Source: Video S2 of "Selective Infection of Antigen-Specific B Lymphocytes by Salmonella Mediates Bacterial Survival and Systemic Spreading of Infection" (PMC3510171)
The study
The authors let B cells take up Salmonella typhimurium through the B cell receptor, then follow the bacteria and the host cells over many hours by live imaging, flow cytometry and plating. They compare primary B cells from the blood of healthy donors with the Ramos human B cell line.

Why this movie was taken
It is the primary B cell half of that comparison; a companion movie shows a Ramos cell. The bacteria express GFP (green) and, according to the matching figure, were coated with anti-IgM antibody complexes to promote uptake. After uptake, cells were washed and kept in gentamicin, which eliminates bacteria outside cells. Living cells were filmed by widefield fluorescence microscopy at 37°C with a 63× objective. Left panel: GFP alone. Right panel: GFP projected on the transmission image of the same field. The caption gives one image every 20 min and a total of 14.5 h, but the file has 28 frames, so the exact interval is uncertain. No clock or scale bar is printed.

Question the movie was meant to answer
What happens over time to the number, brightness and position of the GFP-Salmonella in a primary human B cell, and to the cell itself?

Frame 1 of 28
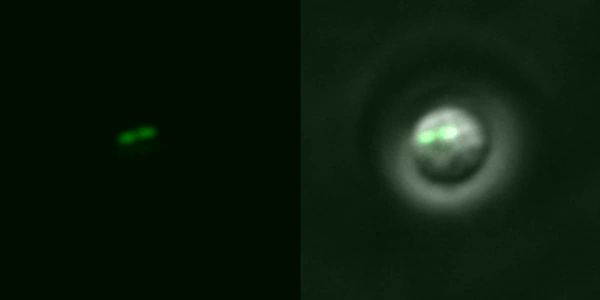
A single human B lymphocyte, from a healthy donor's blood, carries GFP-expressing Salmonella that it was made to take up through its antigen receptor. B cells are poor general phagocytes, but anti-IgM complexes coating the bacteria can crosslink surface IgM, and receptor signalling to actin then draws the particle into a membrane-bound compartment. In other work, B cells that internalise Salmonella this way can process and present its antigens. Inside many host cells, Salmonella remodels its vacuole and replicates, whereas an effective host acidifies the vacuole and kills or restrains it. The movie asks which outcome prevails here, and whether the B cell survives it.

At the start the host looks intact: it is round and smooth-edged, with no blebs. It holds two GFP-bright bodies end to end, together spanning about half the cell's diameter, which fits two short rods or one bacterium late in division; a still frame cannot separate these. They lie off-centre, reaching toward one edge, probably in the thin cytoplasm around or over the large nucleus. Widefield overlap alone does not prove they are inside, though gentamicin makes live external bacteria unlikely. Their GFP shows they have retained the protein, but GFP is stable, so brightness alone does not show that they are growing.

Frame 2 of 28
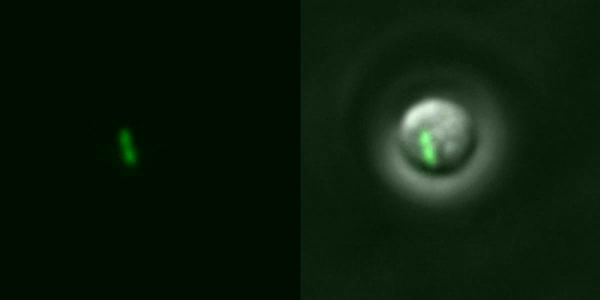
The bacteria have been carried around as one unit. The end-to-end pair has swung through most of a right angle and now points toward a different part of the cell edge, with its length hardly changed. Two free rods in separate vacuoles would probably have drifted apart over an interval of 20 to 30 minutes, so these are more likely joined as a dividing bacterium, or held by one tight vacuole or the antibody coat. The waist between them is less distinct, which could reflect tilt or focus and does not show that division has reversed.

The host's internal texture has also rearranged, so this loosely attached lymphocyte may simply have rolled; motor-driven movement of the vacuole is the alternative. Rolling would carry a surface-bound bacterium too, so the turn does not prove internalisation. The GFP signal shows neither clear multiplication nor loss, and the B cell remains round and smooth-edged, without blebs.

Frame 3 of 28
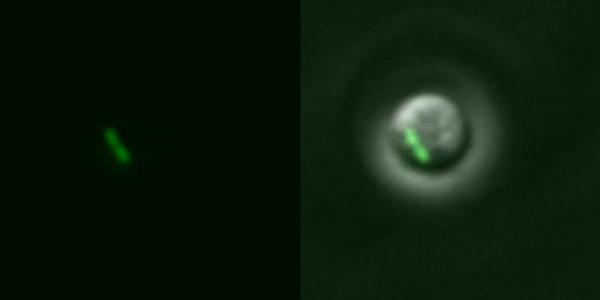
The bacterial pair is still travelling with its host as one unit. The B cell has shifted by about a tenth of its diameter, and the pair has gone with it while turning some 15 to 20 degrees, far less than in the previous interval. It now lies a little closer to the cell's edge. That shared movement supports firm attachment or enclosure without telling the two apart. The host's interior texture has also changed, so slight rolling remains the simplest explanation, although the vacuole could have shifted within the cell.

The pinch between the two bodies is clear again, so its earlier blurring was probably tilt or focus. The pair's length and GFP brightness are essentially unchanged, and its halves have not separated. Salmonella growing freely in rich medium can double in about one such interval, so these bacteria show no sign of rapid growth; they could be pausing, restrained or already dead with stable GFP. The B cell still has a smooth, unblebbed outline.

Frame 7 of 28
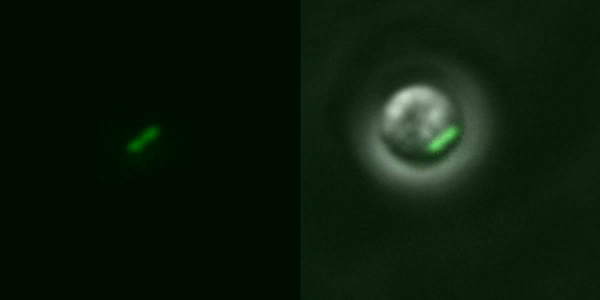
The bacterial pair stays on one flank of the B cell for three intervals, then travels about a quarter of the way around the margin in the last. Its long axis turns the same way throughout, some 60 degrees over the first three intervals while the pair hardly changes flank, and only 35 to 40 degrees during the final quarter-turn. Position and angle therefore do not change together, which in-plane turning of a rigid cell alone would not produce. Some rolling out of the plane, or a vacuole pivoting and sliding through the thin cytoplasm between nucleus and membrane, is probably added. The axis still lies within about 25 degrees of the nearby edge. The interior texture cannot be tracked well enough to choose, and a surface-bound pair would also turn with the cell.

The host itself deforms: it became briefly oval and angular, then rounded up again without blebbing. That reversible change probably reflects working cortical actin, and suggests a live, active lymphocyte.

The bacteria remain two joined halves of nearly constant length and similar GFP brightness. With four more intervals and no added body, restrained growth is now better supported, though stable GFP still cannot distinguish dormant from dead bacteria.

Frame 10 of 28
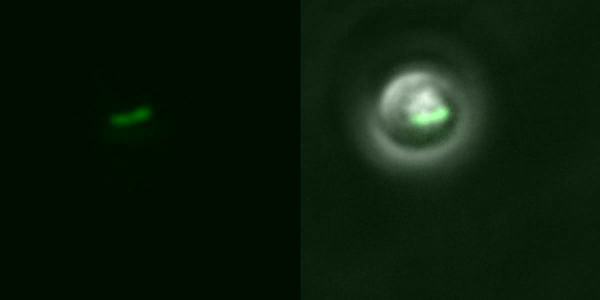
The bacterial pair now behaves like two cells joined end to end. Its halves were nearly in line, then the gap between them became clearer, and now they meet at a slight bend. A rigid single rod should not flex like this, so a late or completed septum, or two rods held in one tight vacuole or antibody coat, fits better. There are still only two bodies, and the brief lengthening has largely reversed, as changing tilt would produce, so sustained growth is not evident.

The pair first swung further along the B cell's margin, then reversed, and now lies inward from the edge, probably over or under the nucleus. Rolling out of plane or vacuole movement could each do this. Meanwhile the host flattened on one side and rounded up again, without blebs, supporting an active cortex. A bright patch now lies beside the bacteria; reorientation or focus could cause it, so it is not yet evidence of damage. It also makes the overlaid GFP look brighter, whereas GFP alone is little changed.

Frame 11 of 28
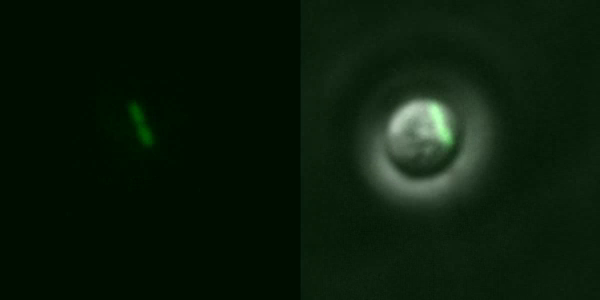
The B cell shifts by about a third of its diameter, its largest step since the early frames, and carries its bacteria along while reorienting them. The pair swings through most of a right angle and returns from over or under the cell's middle to lie along one side, near the margin. Its path does not simply copy the cell's displacement, so the host probably rolled as it moved, or the vacuole slid around the nucleus. Drift of a loosely attached cell could explain the displacement as well as active crawling.

The two halves are nearly in line again with a clear gap, so the bend was reversible, which supports a flexible junction or a changing view of two linked rods. The pair looks slightly longer and dimmer, within what tilt or focus could cause, and no third body has appeared. The bright patch beside the bacteria has largely faded while the host stays round and unblebbed, which argues against lasting damage there.

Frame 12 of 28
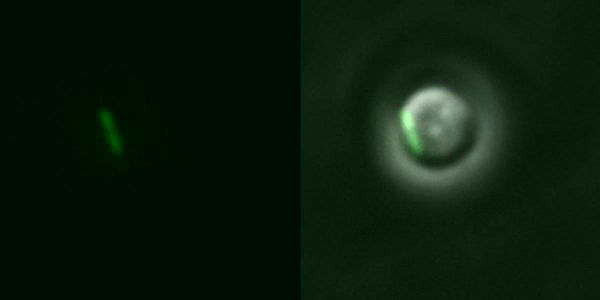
The bacterial pair has crossed to the opposite side of the B cell while keeping almost the same orientation. The host moved by roughly a fifth of its diameter in nearly the opposite direction, so simple drift cannot explain the relocation. The lymphocyte probably rolled about an axis close to the pair's long axis, carrying it over or under the nucleus. A half-turn in the plane would look the same, because the pair's two ends cannot be told apart. The interior texture is also rearranged, which favours whole-cell turning, but a vacuole sliding through the peripheral cytoplasm remains possible. None of these requires bacterial swimming.

The pair's length and GFP brightness are little changed and the gap is fainter, probably from tilt or focus. There is still no third body, so restrained or absent growth remains the better reading. The B cell is slightly flattened on one shoulder but unblebbed, consistent with a still-active cortex.

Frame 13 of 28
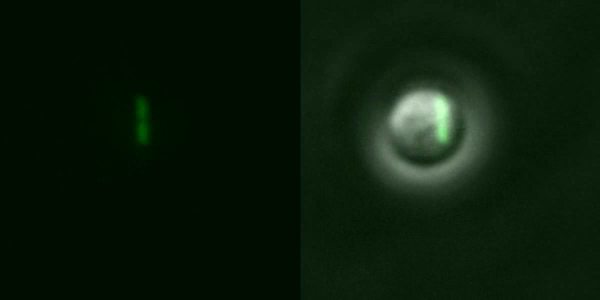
The bacterial pair has crossed the B cell again, back to the side it occupied two frames ago, while the host itself shifted only about a seventh of its diameter the other way. The pair's long axis turned by only some 15 to 20 degrees, so the lymphocyte probably rolled about an axis near that line. Whether it rocked back or kept rolling through a full turn cannot be told at this sampling. The host's interior has rearranged too, which fits rolling, although a vacuole moving around the nucleus or a half-turn in the plane remains possible.

The gap between the two bacteria is distinct again at almost unchanged overall length, so its fading was reversible, as changing tilt or focus would produce. GFP alone is slightly dimmer; the overlay looks brighter only because the pair lies over a bright part of the host. That small dip does not establish killing, and there is still no third body. The B cell remains rounded and unblebbed.

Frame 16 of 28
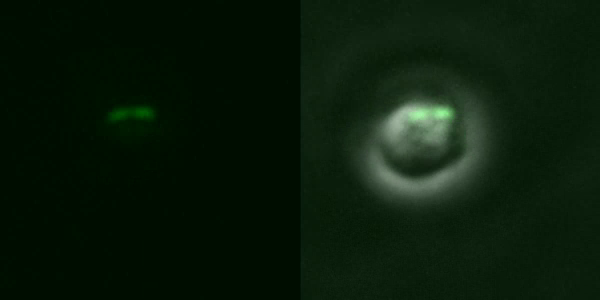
The bacterial pair slips some 20 degrees one way around the B cell's margin, then turns back and travels about a sixth of the way around in the other direction. Its long axis hardly turns at first, then swings roughly 50 degrees in each of the last two intervals. The axis turns further than the pair travels, so the rods pivot or tilt as well as being carried; in-plane turning of the lymphocyte, with some rolling or a vacuole shifting in the peripheral cytoplasm, would produce this.

In the last interval the host changes from round to angular. It flattens along the side where the bacteria lie, with one bacterial end near a corner, and also along part of the far side. Uneven cortical actomyosin tension during renewed motility is a likely cause; stiff rods pressing on the thin cytoplasm could contribute locally, but not easily on the far side. There are no clear blebs, so this is not evidence of dying, though whether it reverses will matter.

The bacteria again show a slight bend and a clear gap. The pair's length is little changed over these intervals, but it is about a fifth longer than in the first frames, as slow elongation or a flatter view would produce. Their small gain in GFP brightness could be focus, and still no third body appears, so division remains undetected.

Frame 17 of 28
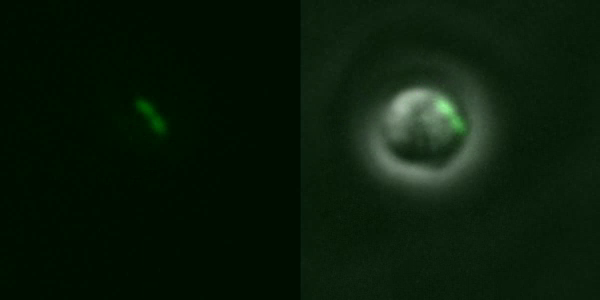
The B cell probably turns as a whole and carries its bacteria back the way they came. The pair swings about 45 degrees around the margin, its axis some 55 degrees, reversing the previous two turns. The host's far-side flattening and its adjoining corner move around the outline in this same reversed direction by a similar angle. A vacuole sliding through the cytoplasm would not need to carry those outline features along, so this favours in-plane rotation for this interval. However, the cortex could have relaxed in one place and contracted in another, and a surface-bound pair would also turn with the cell.

The host has rounded up beside the bacteria, so the flattening there was reversible, as expected of a working actomyosin cortex rather than lasting injury. No blebs are visible.

The bacteria are more nearly in line again, with a fainter gap. The pair looks a little shorter at similar GFP brightness, as a tilt would produce. There is still no third body, so neither division nor loss is evident.

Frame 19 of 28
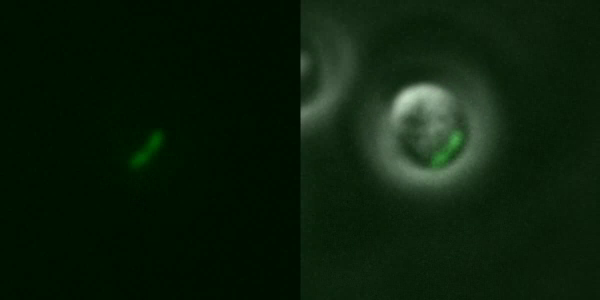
The B cell keeps turning in the same direction as in the last interval, carrying its bacteria. The pair moves about a fifth of the way around the margin, its axis turning some 20 degrees in the first interval and about 55 in the second. The texture of the host's interior, away from the bacteria, turns the same way by about 25 and then 40 degrees. The host's blunt corner also travels with them in the first interval, before it smooths out. Outline, interior and bacteria turning together favour rotation of the whole lymphocyte over a vacuole sliding on its own, although the bacteria could still move slightly within it.

The return to a rounded outline without blebs again fits a reversible cortical change in a living lymphocyte. A second round cell arrives at the edge of the field within one interval, by crawling or drifting. Its visible part carries no evident GFP and does not touch the host.

The bacteria remain two joined halves, now clearly bent along the nearby edge. Their length is little changed. Their dimmer look in the overlay reflects mainly the darker part of the host behind them: their GFP peak is slightly lower, but total GFP is the same.

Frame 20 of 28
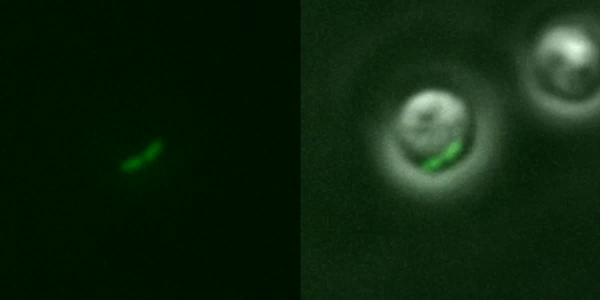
The two linked bacteria stay bent along the B cell's margin as it turns a little further. The gap between them is clear again, and one half lies roughly 25 degrees off the other's axis, matching the curve of the nearby edge. Two rods with a flexible junction, held in the thin cytoplasm between nucleus and membrane, would probably sit this way, although a tight coat on the outer surface could do the same. The pair is only about a twentieth longer and its GFP slightly brighter, within the reversible changes seen with tilt or focus, and there is no third body, so this is not evidence of division.

The pair slips only some 20 degrees around the margin, slower than in the previous interval, while the host shifts by about a tenth of its diameter. The host's interior texture turns in the same direction, by about 35 degrees, so whole-cell rotation again probably carries the bacteria. The host stays round and unblebbed.

The neighbour has left one edge of the field, and a round cell without evident GFP now lies on the opposite side. If it is the same cell, it passed the host by crawling or drifting; a different cell is equally possible.

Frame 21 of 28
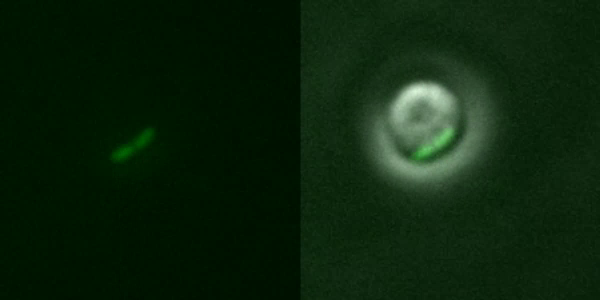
The B cell now moves without appreciably carrying its bacteria around. The host shifts by about a sixth to a fifth of its diameter, and the pair shifts by nearly the same distance in the same direction, keeping its place along the margin and rotating only a few degrees. Translation and the bacteria's movement around the host are therefore separable here: the lymphocyte probably crawled or was nudged by drift, with little net rolling, and the bacteria did not slide noticeably around the nucleus. The pair is firmly held, although a tight surface attachment would travel in the same way.

The two rods have straightened slightly, so the bend was again reversible, as a flexible junction or a change of tilt would allow. The pair lengthens slightly, by about 7 percent, and is now roughly a third longer than in the first frames, with its GFP spread over that length rather than increased. Slow elongation without division would do this; so would rods now lying flatter. There is still no third body.

The host stays round and unblebbed. The neighbour has left the field within one interval, moving much farther than the host, so a uniform shift of the field cannot explain both.

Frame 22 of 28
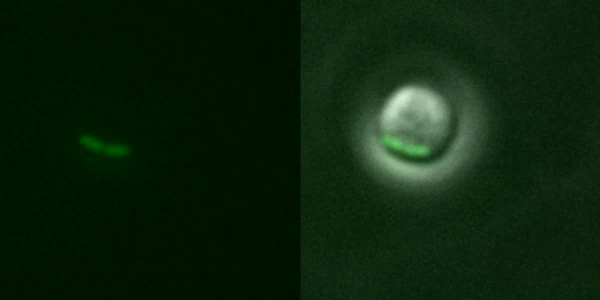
The B cell's bacteria again move around its margin, after an interval in which they kept their place. The pair shifts roughly 50 degrees around the cell and its long axis turns by a similar angle, while the host moves only about an eighth of its diameter. The texture of the host's interior, away from the bacteria, turns about 50 degrees in the same direction. That three-way match favours in-plane turning of the whole lymphocyte over a vacuole sliding through still cytoplasm. The central dark spot has lost definition, which suggests some rolling or a focus change as well.

The two rods bend again, by some 20 to 25 degrees, roughly following the nearby edge. The repeated bending and straightening supports a flexible junction between two cells, or two rods held closely together. Their overall length and GFP brightness are little changed over this interval and there is still no third body, so division remains undetected. The host is slightly less round but unblebbed, with no sign of dying.

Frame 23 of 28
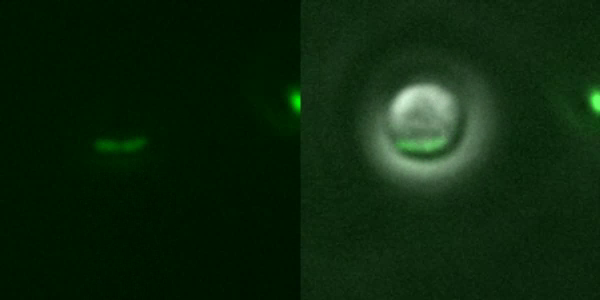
The B cell's bacteria turn back, a short way in the opposite direction to the last interval. The pair moves some 20 degrees around the host and its long axis turns by a similar angle, while the host shifts about a tenth of its diameter. The host's interior texture, away from the bacteria, turns back by the same 20 degrees, so the whole lymphocyte probably rocked and took the bacteria with it. The shallow bend between the rods persists through the turn and still roughly follows the nearby edge, as expected if they are held there.

The pair's length is little changed, its GFP is slightly dimmer within earlier variation, and no third body appears. The host remains rounded and unblebbed.

A much brighter GFP-positive object enters at the field's edge, well separated from the host, which still holds both its bacteria, so it is not bacteria released from this cell. It could be clustered or end-on bacteria, inside another cell or drifting free and possibly dead. Its brightness alone does not show growth elsewhere.

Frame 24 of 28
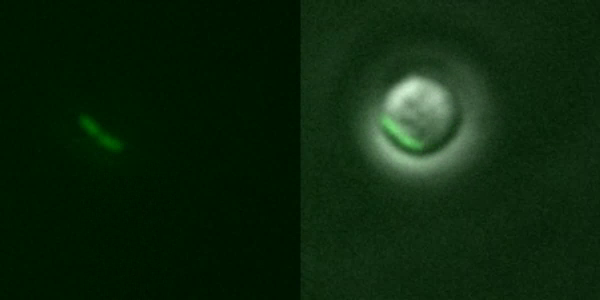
The B cell reverses once more, and its bacteria sweep faster the other way around its margin. The pair travels roughly 40 degrees around the host and its long axis turns by about the same angle, undoing the previous small turn and going beyond it, while the host shifts only about a tenth of its diameter. The interior texture away from the bacteria turns some 30 degrees the same way, so rocking of the whole lymphocyte fits better than a vacuole sliding on its own. The host's bright side barely moves, which is probably optical shading and so cannot report rotation.

The two rods lie slightly nearer the edge and keep a shallow bend along its curve, as expected if they are pressed into thin cytoplasm, or tightly attached outside. Their length is little changed, their GFP is similar, and there is no third body, so division remains undetected. The host is rounded and unblebbed.

The bright GFP-positive object has left the field, so it was mobile or drifting, without contacting this cell in either frame.

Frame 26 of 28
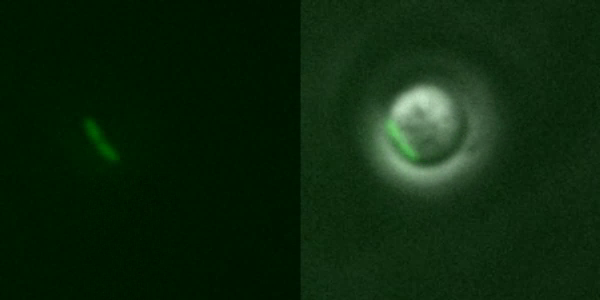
The B cell goes on rocking, and its bacteria move back and forth along its margin. The pair first slips 10 to 15 degrees one way, then returns and overshoots its starting place, moving 20 to 30 degrees the other way. Its long axis turns by similar angles each time, while the host shifts only about a tenth of its diameter per interval. The interior texture away from the bacteria swings with them, about 20 degrees and then about 30 back. Back-and-forth turning of a loosely attached lymphocyte therefore explains the movement better than a vacuole sliding reversibly through the cytoplasm. The host's bright side again stays put, which favours optical shading for that side.

The gap between the two rods sharpens and then fades, while their shallow bend along the edge persists, as expected of two linked cells seen at changing tilt or focus. Their length and GFP brightness are little changed over these intervals and there is still no third body, so neither division nor clear loss is evident. The host remains rounded and unblebbed, with no sign of dying late in the recording.

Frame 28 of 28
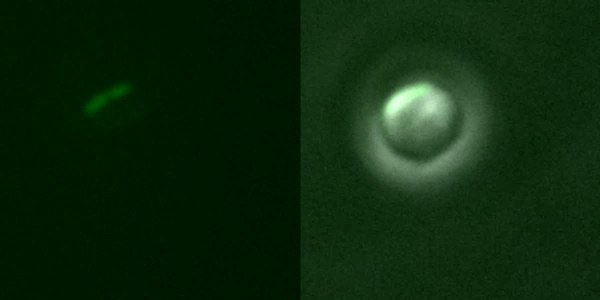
The B cell ends the recording intact, still carrying its two linked bacteria, which sweep about a quarter-turn around its margin. The pair moves some 60 to 70 degrees in the first interval and 25 to 30 in the second, its long axis turning to match, while the host's centre barely shifts. The interior texture turns about 30 degrees with it in the second interval, so in-plane turning of the lymphocyte is likely there; the larger first step is harder to match.

The host finishes with a blunt corner opposite the bacteria, without blebs. Earlier corners smoothed out, so uneven cortical tension is likelier than injury, though its reversal is not recorded. The rods look brighter only over the host's bright side. The faint haze beside them has accompanied the pair since early in the recording, so it is probably scattered or out-of-focus light rather than newly leaked GFP.

Over the whole film the pair neither divides nor is cleared, and the host shows no sign of dying. The rods end a quarter to a third longer than they began, with a lower GFP peak but about the same total GFP. In this cell that fits bacteria that survive without dividing, perhaps elongating slowly, or dormant or killed bacteria holding stable GFP and now lying flatter. In other work Salmonella survived in primary human B cells without replicating (PMC2946406); plating would test viability here.

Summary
A primary human B cell can take up anti-IgM-coated Salmonella through its antigen receptor and enclose it in a vacuole, where the bacteria may replicate, persist or die. Times run from 20 min per frame to the interval that fits 14.5 h; the companion films' 30 min per frame would give about 14 h, so the longer times are likelier.

One B cell carried two end-to-end GFP-bright bodies from the start to frame 28 (9–14.5 h). Off-centre at first, they lay over or under the cell's middle in frame 10 (3–5 h), crossed the cell in frames 11–13 (about 3.5–6.5 h), then mostly followed its margin, reversing direction several times (frames 17, 23, 24, 25 and 26). From frame 17 the host's interior texture usually turned with them, so whole-cell rotation probably carried them. The host flattened and rounded up reversibly, notably in frames 5–7, 9–10 and 16–19, and never visibly blebbed.

The pair's projected length rose from about half the host's diameter (frames 1–7) to nearly two-thirds (frames 21–28). Its GFP peak fell by about a third while total GFP stayed about the same. No third body appeared.

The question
Partly answered, for one cell. Number: two linked bodies persist throughout, without visible division, separation or clearance. Brightness: total GFP is retained, spread over a longer pair; display scaling is unknown and background rises late. Position: repeatedly changed, mostly marginal from frame 16 onward. Host: intact and intermittently changing shape, with a blunt corner at the end but no sign of death.

The companion Ramos cell began with two short bodies and later held a chain or cluster of more, so multiplication is visible by this method. In a companion primary cell treated with an apoptosis-inducing drug, GFP rose more than tenfold late in the film. Other work reports that Salmonella survives in primary human B cells without replicating, but replicates in Ramos cells (PMC2946406). This film shows persistence without division; it does not show viability, and widefield overlap does not prove enclosure.

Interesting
1. The bacterial pair becomes a quarter to a third longer without added bodies or extra total GFP. Slow elongation without division could spread a fixed GFP pool; less tilt once the pair lay along the margin would also conserve total GFP. Confidence: high for projected length, low to moderate for growth. Test with z-stacks, a GFP-dilution reporter and a septum or membrane dye.

2. The two rods repeatedly bend and straighten but never separate (frames 10, 11, 16, 19–22). They may be daughters whose separation stalled, or rods held by antibody or a tight vacuole. Confidence: high for bending, low for cause. Test with LAMP1 and anti-IgM labelling, and uncoated bacteria.

3. The bacteria turn with the host: a corner moved with them in frames 17–18, and the interior texture in most intervals from frame 17 onward. Host rotation, rather than vacuole transport, probably dominates late. Confidence: moderate to high late, low before frame 16. Test with nuclear and vacuole markers, an outside-only antibody stain, and actin or microtubule inhibitors.

